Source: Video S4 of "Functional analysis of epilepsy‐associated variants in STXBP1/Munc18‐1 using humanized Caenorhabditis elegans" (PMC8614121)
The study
The authors made a null allele of the worm gene unc-18, put human STXBP1 (wild-type or one of eight epilepsy-associated missense variants) into these worms as extrachromosomal transgenes under the unc-18 promoter, and compared the strains in locomotion, pharyngeal recording and drug-induced seizure assays.

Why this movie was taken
It illustrates locomotion on solid medium, the behaviour scored as body bends per minute (one bend is a complete sinusoidal movement and back). If it is Video S4, the worms are unc-18(ulv12) carrying human STXBP1 with the V84D substitution. Transmitted light, single view, no fluorescent marker shown; worms of different sizes are in the field, apparently on an agar plate. Worms were kept at 20°C. Frame interval and scale are not given.

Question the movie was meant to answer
How do worms of this strain move on an agar surface?

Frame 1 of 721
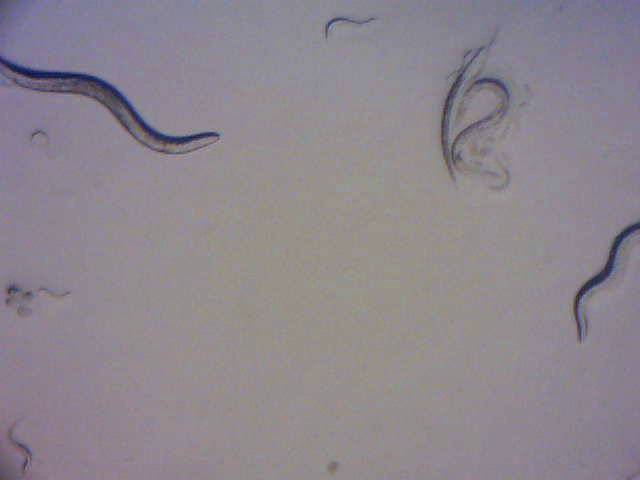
These are *C. elegans* of mixed ages on agar, where crawling reports how well motor synapses release transmitter. In worms generally, cholinergic motor neurons contract body-wall muscle on one side while GABAergic neurons relax the opposite side; this alternation travels along the body as a dorsoventral wave, and because the animal lies on its side, the wave pushes against the agar and drives it along. Transmitter release depends on UNC-18, the worm Munc18, which binds syntaxin and helps SNARE complexes assemble; worms lacking it are viable but severely impaired in locomotion (PMC10697816). Here human STXBP1, possibly the V84D variant, would have to do that job. An extrachromosomal array can be lost or mosaic, so individuals may differ in rescue.

At the start, the large, probably adult worm holds a shallow sinusoid, and the slimmer worm at the opposite edge holds tighter, alternating bends. Both therefore have organised dorsoventral muscle tone rather than a straight, limp body, although one frame cannot show whether the waves are propagating. The adult's pale, blunt free end is probably its head. Thin larvae and a small cluster of egg-like bodies suggest a reproducing population. The looped feature between the two larger worms could be a disturbed agar surface or a worm partly embedded in it; movement should decide.

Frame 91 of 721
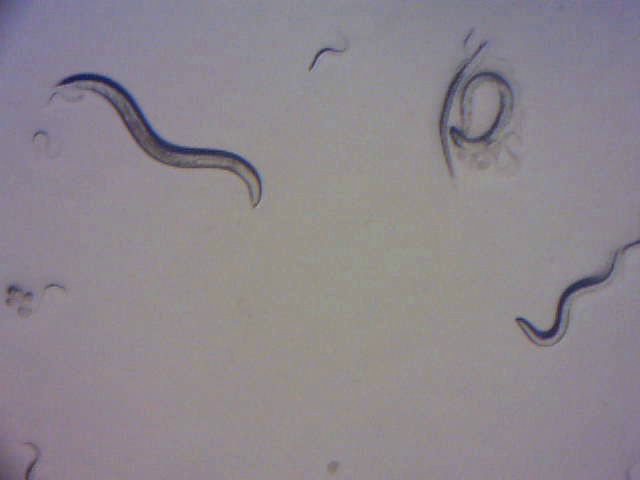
Motor circuits in both crawling worms are producing propagating waves, which the first frame could not show. The adult moves forward with its pale end leading and swinging to alternate sides, supporting its identification as the head; it completes about two full head cycles. Bends formed behind the head pass backward along the body, most clearly late in the interval, and the tail comes into view as the animal advances by a quarter to a third of its length. Progress is uneven: the body flattens and the tail barely moves midway, before deeper bends restore thrust. The slimmer worm also crawls inward on tighter bends, drawing its thin tail behind it.

This needs repeated, side-alternating transmitter release, so Munc18 function is evidently sufficient for sustained crawling here. Whether it is slower than wild type cannot be judged without a time scale.

The looped feature is a live worm: it closes from an open hook into a ring beside a fairly fixed curved edge without leaving it, so it may be confined there, though no break in the agar can be seen. Several larvae also flex.

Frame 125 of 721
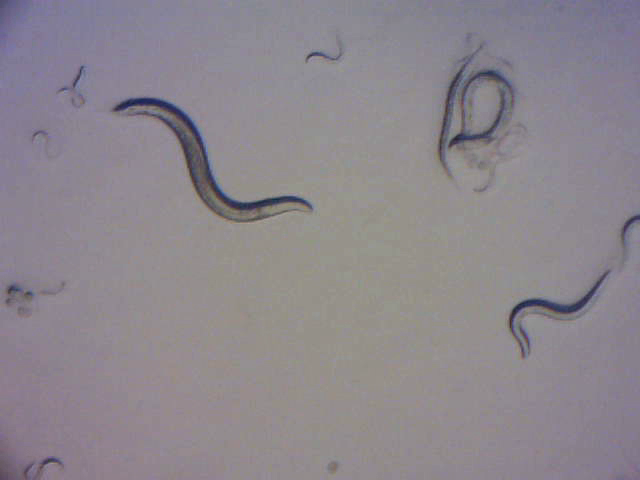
The adult's motor circuit completes a head swing to the opposite side while the earlier bend travels down the body. Its head deepens a turn to one side and pauses, then swings across, and by the end its tip is curving back. The first bend meanwhile passes from behind the head to the posterior body, and the animal advances by roughly a fifth of its length. Alternating contraction and relaxation thus stays coordinated from head to tail. The bend also slides tailward across the agar by about a third of a body length, more than the animal gains, so most of this wave is lost to slip instead of becoming travel; shallow grip on the surface could explain this without a synaptic defect.

The slimmer worm likewise forms a new head bend as its older one moves tailward. A gap now separates its tapered tail from the strand at the edge, so that strand, earlier taken as its tail, is probably a separate worm.

The confined worm flattens one side of its ring but gains no ground, so active muscle here produces no travel. Several larvae keep flexing.

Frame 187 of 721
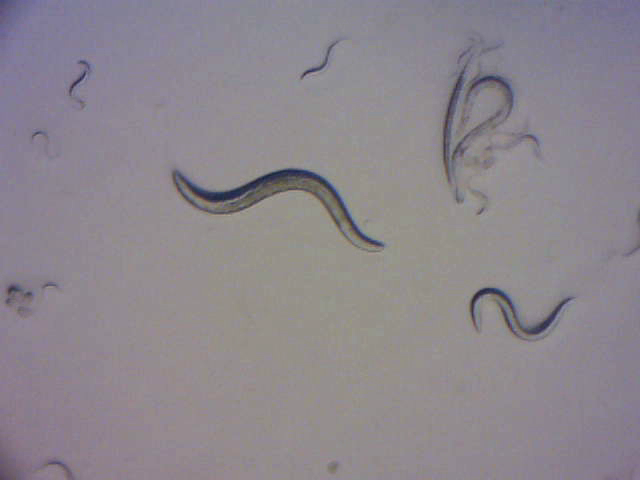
The adult's motor circuit runs through about one and a half crawling cycles: its head swings to one side, bends deeply to the other, then swings back and begins another reversal. The deep bend made behind the head reaches the posterior body as an opposite bend fills the middle, so alternation is preserved along the body. The animal advances about a third of its length, with most of the late gain coming as this bend travels tailward. The bend again slides backward over the agar, so slip is recurrent; shallow grip or weak sideways force could both explain it.

The slimmer worm completes a similar head cycle with tighter bends and moves inward. The worm at the edge withdraws separately, supporting its earlier reidentification.

The confined worm opens its ring into a teardrop. The neighbouring "fixed edge" also shifts and now shows a tapered end, so it is probably worm body, either a second animal or part of the same one. A thin larva beside them extends and flexes.

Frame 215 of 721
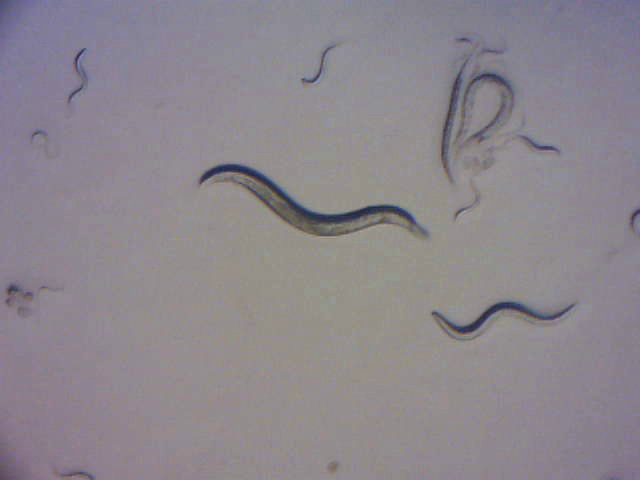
The adult's motor circuit makes one deep head bend, holds it, then reverses it. The head swings across quickly and keeps nearly the same posture and position through the middle of the interval, before its tip turns back late on. The hold lasts about 26 frames, at the long end of this worm's own head swings (14 to 26 frames so far), so it is not clearly a pause in the head oscillator. Meanwhile the posterior bend keeps moving tailward and deepening as the tail creeps forward. Head-to-tail coupling therefore persists, but the worm gains only about a tenth of its length. Slip recurs, as the mid-body bend slides back over the agar.

The slimmer worm unfolds its head hook and swings its head to the other side while its bends flatten. Its head reaches forward, but its tail hardly moves, so this is mainly a change of shape rather than travel.

The confined worm's loop narrows slightly. The tapered end I assigned to its straight neighbour was probably at least partly a larva, now separate below it; another larva extends outward.

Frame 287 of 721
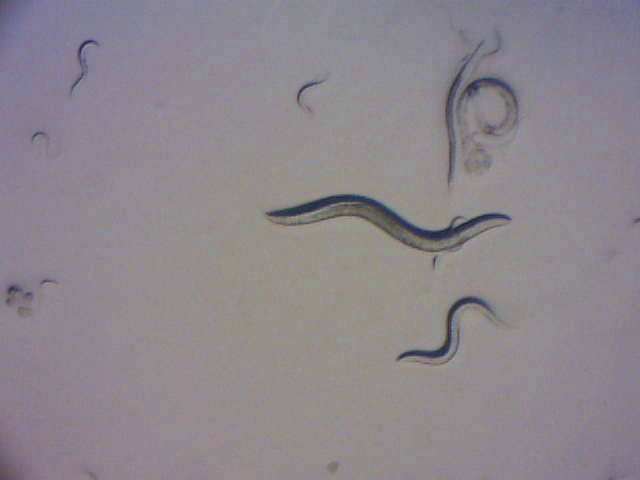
The adult's head oscillator completes about one and a half cycles, with each new bend handed down the body. A bend formed behind the head reaches the anterior half of the tail side before the next matching bend appears. Yet the worm advances only about a third of its length, because that bend slides backward over the agar by nearly as much. Rhythm and coupling are therefore intact, and conversion into thrust is the weak step, probably because shallow bends grip poorly or the surface is wet.

The adult's head meets a larva, bends away, and crawls across it without reversing; the larva's ends protrude on both sides.

The slimmer worm steers instead: it deepens one head bend into a hook, extends in the new direction and counterbends. Its body follows with little slip, so strong muscle contraction is available here.

The confined worm coils on itself. Its leading end, pale in front of a dark spot that probably marks the start of the gut, sweeps from the lower side round the inside of the loop until its tip reaches the opposite strand. The pale front suggests that this end is the head, and the coil shows strong one-sided contraction.

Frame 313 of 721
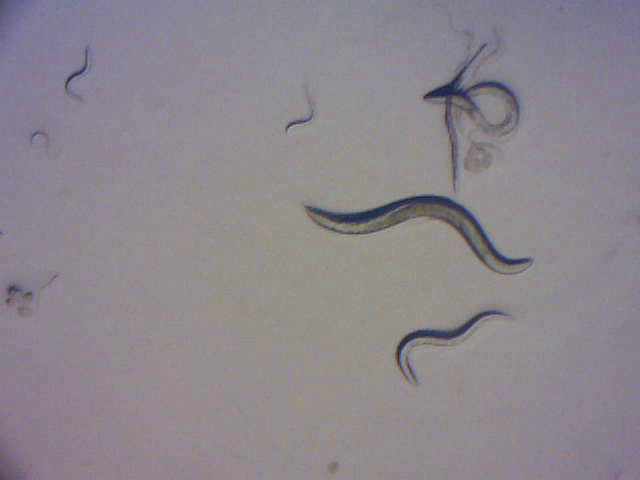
The adult's motor circuit drives one large head swing and then its reversal, handing each bend backward on schedule. The head sweeps deeply to one side until mid-interval, then its tip curls the opposite way. Meanwhile, the bend from the anterior half slides into the tail half as a counterbend replaces it. The tail gains only about a seventh of a body length while that older bend shifts much farther back over the agar, supporting the earlier view that thrust, more than rhythm, is limiting. The larva under the adult disappears from view as the body slides over it.

The slimmer worm hooks its head into a turn as its rear bend flattens; its tail stays almost in place, so this is reorientation.

The looped worm now pushes its coiled end across its own opposite strand and then over its straight neighbour, which kinks at the crossing. This favours two animals and shows that its confinement is incomplete; the pale front followed earlier makes this end probably the head. The two larger free larvae also reverse or shift their bends, showing active alternation.

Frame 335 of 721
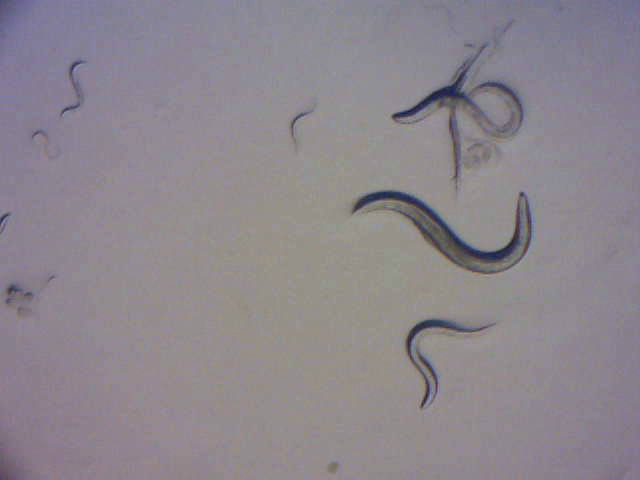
The adult's motor circuit stays within one long head swing: the head curls to one side, partly straightens, then curls more deeply to the same side without an intervening opposite swing. Behind it, both body bends keep passing tailward, so the wave continues while the head holds its side. The swing is already near the long end of this worm's earlier ones (12 to 28 frames), so it could be simply a slow swing or the start of a turn. The tail gains about a fifth of a body length, but the head goes nowhere beyond turning, so much of that gain comes from the body shortening as its bends deepen. Such deep curvature shows that strong muscle contraction is available, which weakens weak muscle drive as the explanation for its shallow, slipping bends.

The slimmer worm completes its turn: it hooks tighter, extends in a new direction and counterbends, with its tail just beginning to follow.

The looped worm pushes its crossing end farther out and bends it, while the loop keeps its size. Its body is therefore probably sliding through the loop behind a leading head. Several free larvae also re-form their bends.

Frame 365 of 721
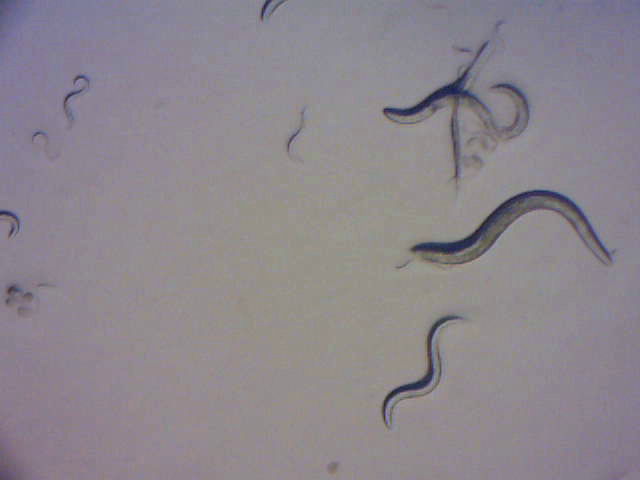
The adult's head oscillator makes its opposite swing: the head uncurls, crosses over and bends deeply to the other side, and this new bend takes over the front half while the old one moves into the tail half. The counterbend restores roughly the original heading, so the preceding flexion was a slow head swing, about 30 frames long, and not the start of a turn; the new swing is still under way after more than 20 frames. The tail advances by nearly a third of the body length. The older bend still slips backward, but the new deep one stays almost in place, which suggests that deeper curvature improves grip. A thin larva emerges beside the tail, probably the one crossed earlier.

The slimmer worm swings its head outward, then begins to reverse it, with its tail following by about a fifth of a body length.

The looped worm's ring opens, exposing a free end curving back as its leading end edges outward. This supports the body sliding forward, with the tail now following round the loop, though some simple uncoiling may contribute.

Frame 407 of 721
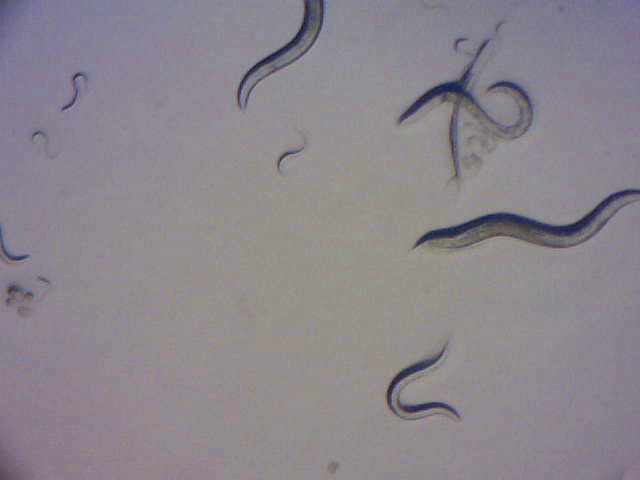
The adult's head oscillator keeps alternating, but this cycle yields almost no travel: the head swings across and holds there, and its tip begins bending back only at the end, while the tail stays where it was. The deep bend that had held its place now flattens and slides tailward by about a sixth of a body length, so the head's gain is mostly the body lengthening. Grip fading as the bend flattens fits the earlier link between curvature and thrust.

The slimmer worm hooks its head deeply, extends it in nearly the opposite direction and counterbends into a U. Its tail follows, so this is a real turn.

A third large worm crawls in past the edge, probably head first. Its leading end swings to alternate sides and advances quickly, so slow progress is not universal on this plate; mosaic rescue, age or local wetness could explain the difference.

The looped worm only bends its leading end, late, while its free end stays put, which weakens my suggestion that its body was sliding through the loop.

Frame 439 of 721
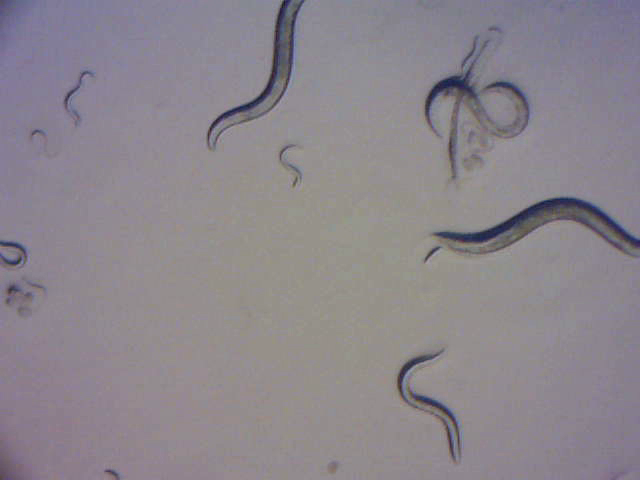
The adult's motor circuit hands a new bend from the head side to mid-body, although its head has left the field. That bend deepens as it slides tailward over the agar, while the tail gains less than a tenth of a body length, mostly late. Depth alone therefore does not prevent slip, which weakens my link between curvature and grip; a wet surface may matter more. A slender end emerges beside the tail, probably a larva trapped beneath the adult.

The third worm swings its head across, then more sharply back, and its tip counterbends. Its body follows, so it gains ground faster than the adult.

The slimmer worm opens its U into an S by extending its head, mostly early, then nearly holds that posture; its tail hardly moves.

The looped worm curls its leading end into a hook while the loop only tightens slightly, so this is bending in place rather than sliding. A larva beside the egg-like cluster curls almost into a ring, showing strong one-sided contraction.

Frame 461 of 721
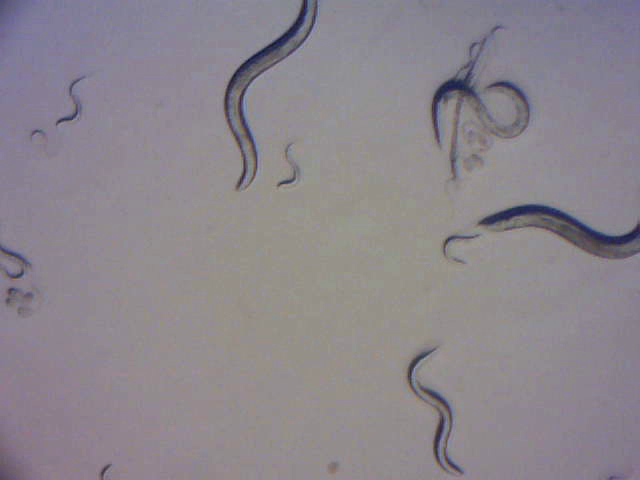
The adult regains some traction. Its tail advances by roughly a sixth of a body length, more than in the previous interval, while the mid-body bend slides tailward by a little less and a counterbend fills in ahead of it. Propagation thus stays intact, and slip varies from cycle to cycle, which fits a changing surface grip at least as well as a fixed synaptic deficit. As the tail slides off, the slender end beside it is revealed as a live, hooked larva, confirming the earlier guess.

The third worm swings its head across and counterbends its tip. Its new front bend also shifts backward as the head advances, so slip is not confined to the adult.

The slimmer worm adds a new head bend while its older rear bend flattens, and its tail barely follows.

The looped worm straightens its hooked leading end without moving the loop. The ring-shaped larva near the egg-like cluster opens, and two free larvae swing an end to the opposite side, so contraction is reversible in these animals too.

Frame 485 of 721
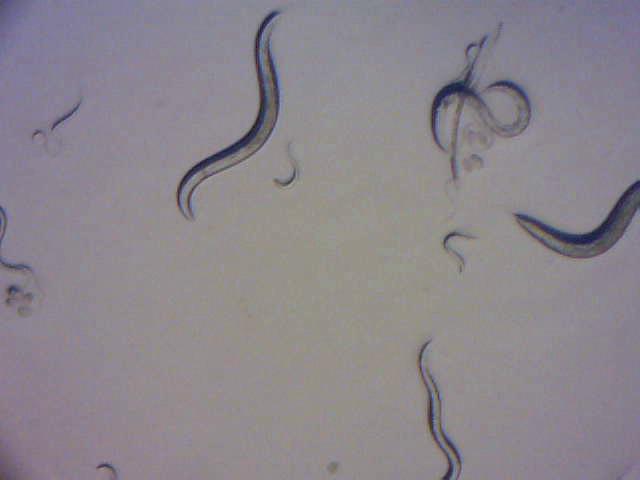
The third worm runs through about half a crawling cycle: its head sweeps to one side, reaches furthest mid-interval, then curls to the other. The bend made behind the head moves to mid-body and the older one runs to the tail, so head-to-tail coordination is intact. Its entire body is now visible, with a slender tail trailing, which confirms that it entered head first. Its head advances about a quarter of a body length, while its tail shifts mostly sideways. Its bends also slip backward over the agar, so faster progress here does not depend on slip-free grip.

The adult's tail gains roughly an eighth of a body length as its bend slides back by a similar amount, showing the same partial traction.

The slimmer worm's new head bend carries its head out of the field; its rear bends flatten while the tail does not follow, so this is extension more than travel.

The looped worm curls its leading end again without moving the loop. The larva by the edge cluster unfolds, and others reverse or relax their bends.

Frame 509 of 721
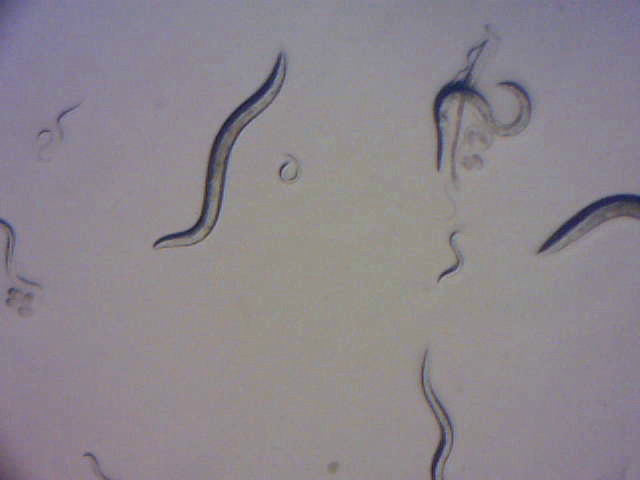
The third worm's motor circuit drives another half cycle: its head uncurls and reaches forward until late in the interval, then flicks quickly to the opposite side, starting a counterbend behind the head. The previous front bend passes to mid-body as the older one runs out near the tail. Its tail now follows by roughly a sixth of a body length, while that front bend slides back over the agar by about as much. Wave propagation is robust, but slip still costs it distance.

The adult's tail-side bend runs off the end and the opposite bend replaces it, swinging the tail across. The slimmer worm's bends also travel tailward, yet its tail barely advances.

The looped worm uncurls and extends its leading end, while its free end retreats round the loop and opens it. Both ends move in the same direction along the body, which revives the sliding idea that earlier notes had weakened. The larva beside the third worm tightens from hook to ring late on, while the central larva changes from a C to an S.

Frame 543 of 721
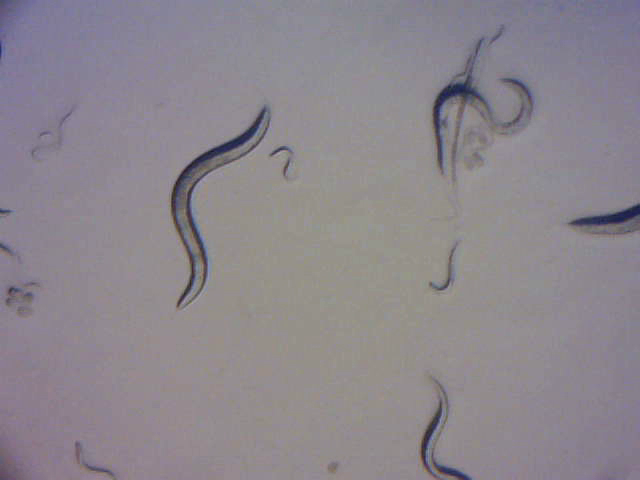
The third worm's motor circuit completes nearly a full head cycle, and its wave now yields real travel. Its head swings quickly across into a deep hook by mid-interval, extends forward, then curls its tip back. The hook's bend passes to mid-body as a counterbend forms ahead of it. Head and tail each gain about a quarter of a body length, the tail mostly late, although this bend still slides backward over the agar by nearly a fifth. Transmission is therefore supporting both rapid alternation and useful thrust, with slip only a partial loss.

The adult's tail withdraws by roughly an eighth of a body length as its curvature reverses. The slimmer worm's bends deepen and its tail now follows, unlike before.

The looped worm's ends and loop barely move, so the sliding suggested last time did not continue. The larva beside the third worm opens its ring into a double bend, and the central larva goes from an S to a hook, showing that contraction remains reversible.

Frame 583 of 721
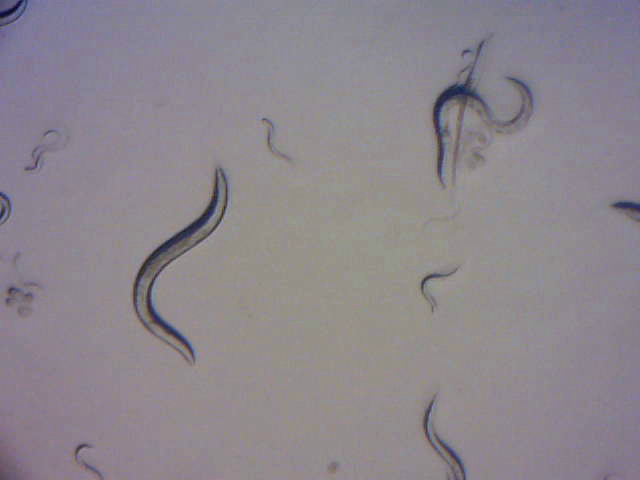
The third worm's motor circuit completes nearly one full head cycle, giving the best sustained travel yet in this animal. Its head snaps to one side early, extends, then curls back and swings to the other. Each bend passes tailward in order, so release remains coordinated along the cord. Its tail gains nearly a third of a body length and its head about a quarter. The older front bend first slides backward over the agar by a similar distance, but late on both bends slow and nearly hold their places while the tail keeps advancing. The same slide-then-hold sequence occurred one half-cycle earlier, so slip seems to vary with the phase of the crawling cycle; that fits ordinary gait mechanics and does not by itself separate poor surface grip from weak muscle drive.

The adult's tail withdraws almost out of view. The slimmer worm's bends run off its tail, with little gain. The looped worm barely changes. The central larva reverses its bend, and the larva near the third worm alternates from a hook to a shallow S. Part of another large worm appears at the field edge, its body curved.

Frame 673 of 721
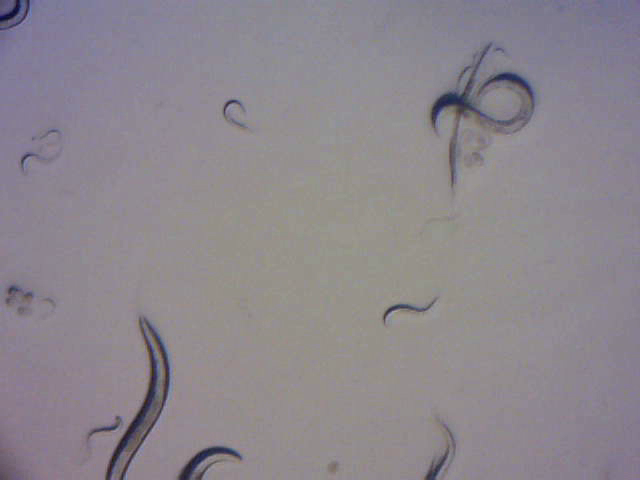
The third worm's motor circuit runs about one and a quarter regular head cycles before its head leaves the field, and the body wave continues behind it. This is its best travel yet: its tail advances by roughly three-fifths of a body length. Nearly the same posture returns one cycle later, farther along, as expected of a steady head oscillator handing each bend backward. Its bends again slide toward the tail and then nearly hold their places while the body moves on, so the alternation of slip and grip noted last time recurs. Repeated cycles clearly outrun the loss. Its head comes close to a larva, then swings aside without a reversal.

The slimmer worm's rear bends change sides while its tail barely follows. The looped worm pulls its leading end back, in an early and a late step, as its free end closes the ring early on. Both ends slide the same way along the body, so it is probably backing up.

The central larva alternates bends and crawls a little more than half its own length. Another large worm curves in beside the departing third worm, while the adult disappears.

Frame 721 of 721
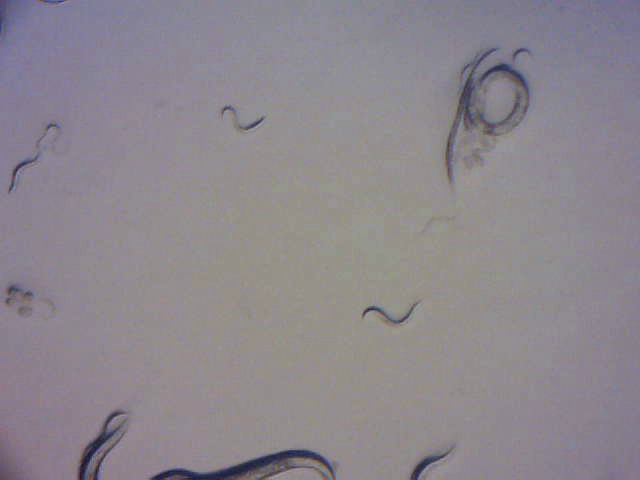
The third worm's motor circuit keeps it crawling forward out of view: its tail withdraws steadily, fastest at the start, by a third of a body length or slightly more. Its body slides onto the neighbouring larva, whose free end stays hooked and still flexes, so contact does not stop either animal.

The large head beside it makes nearly a full cycle, swinging away from the field edge and then curling back as it advances. It belongs to a separate worm, not to the third worm turning back: by the end, the visible parts of the two together are larger than one whole third worm.

The looped worm withdraws its crossing end completely, closing the ring. Because that end is probably its head and had pushed out earlier, this strongly suggests backing up. Its command circuit can therefore probably drive reverse as well as forward movement, even when crowded. The central larva reverses its bend and gains about a third of its length; the upper larva turns a hook into an S.

Overall, these worms sustain coordinated alternation. Slip and speed vary among individuals, but without a time scale or controls they cannot be assigned to the STXBP1 variant.

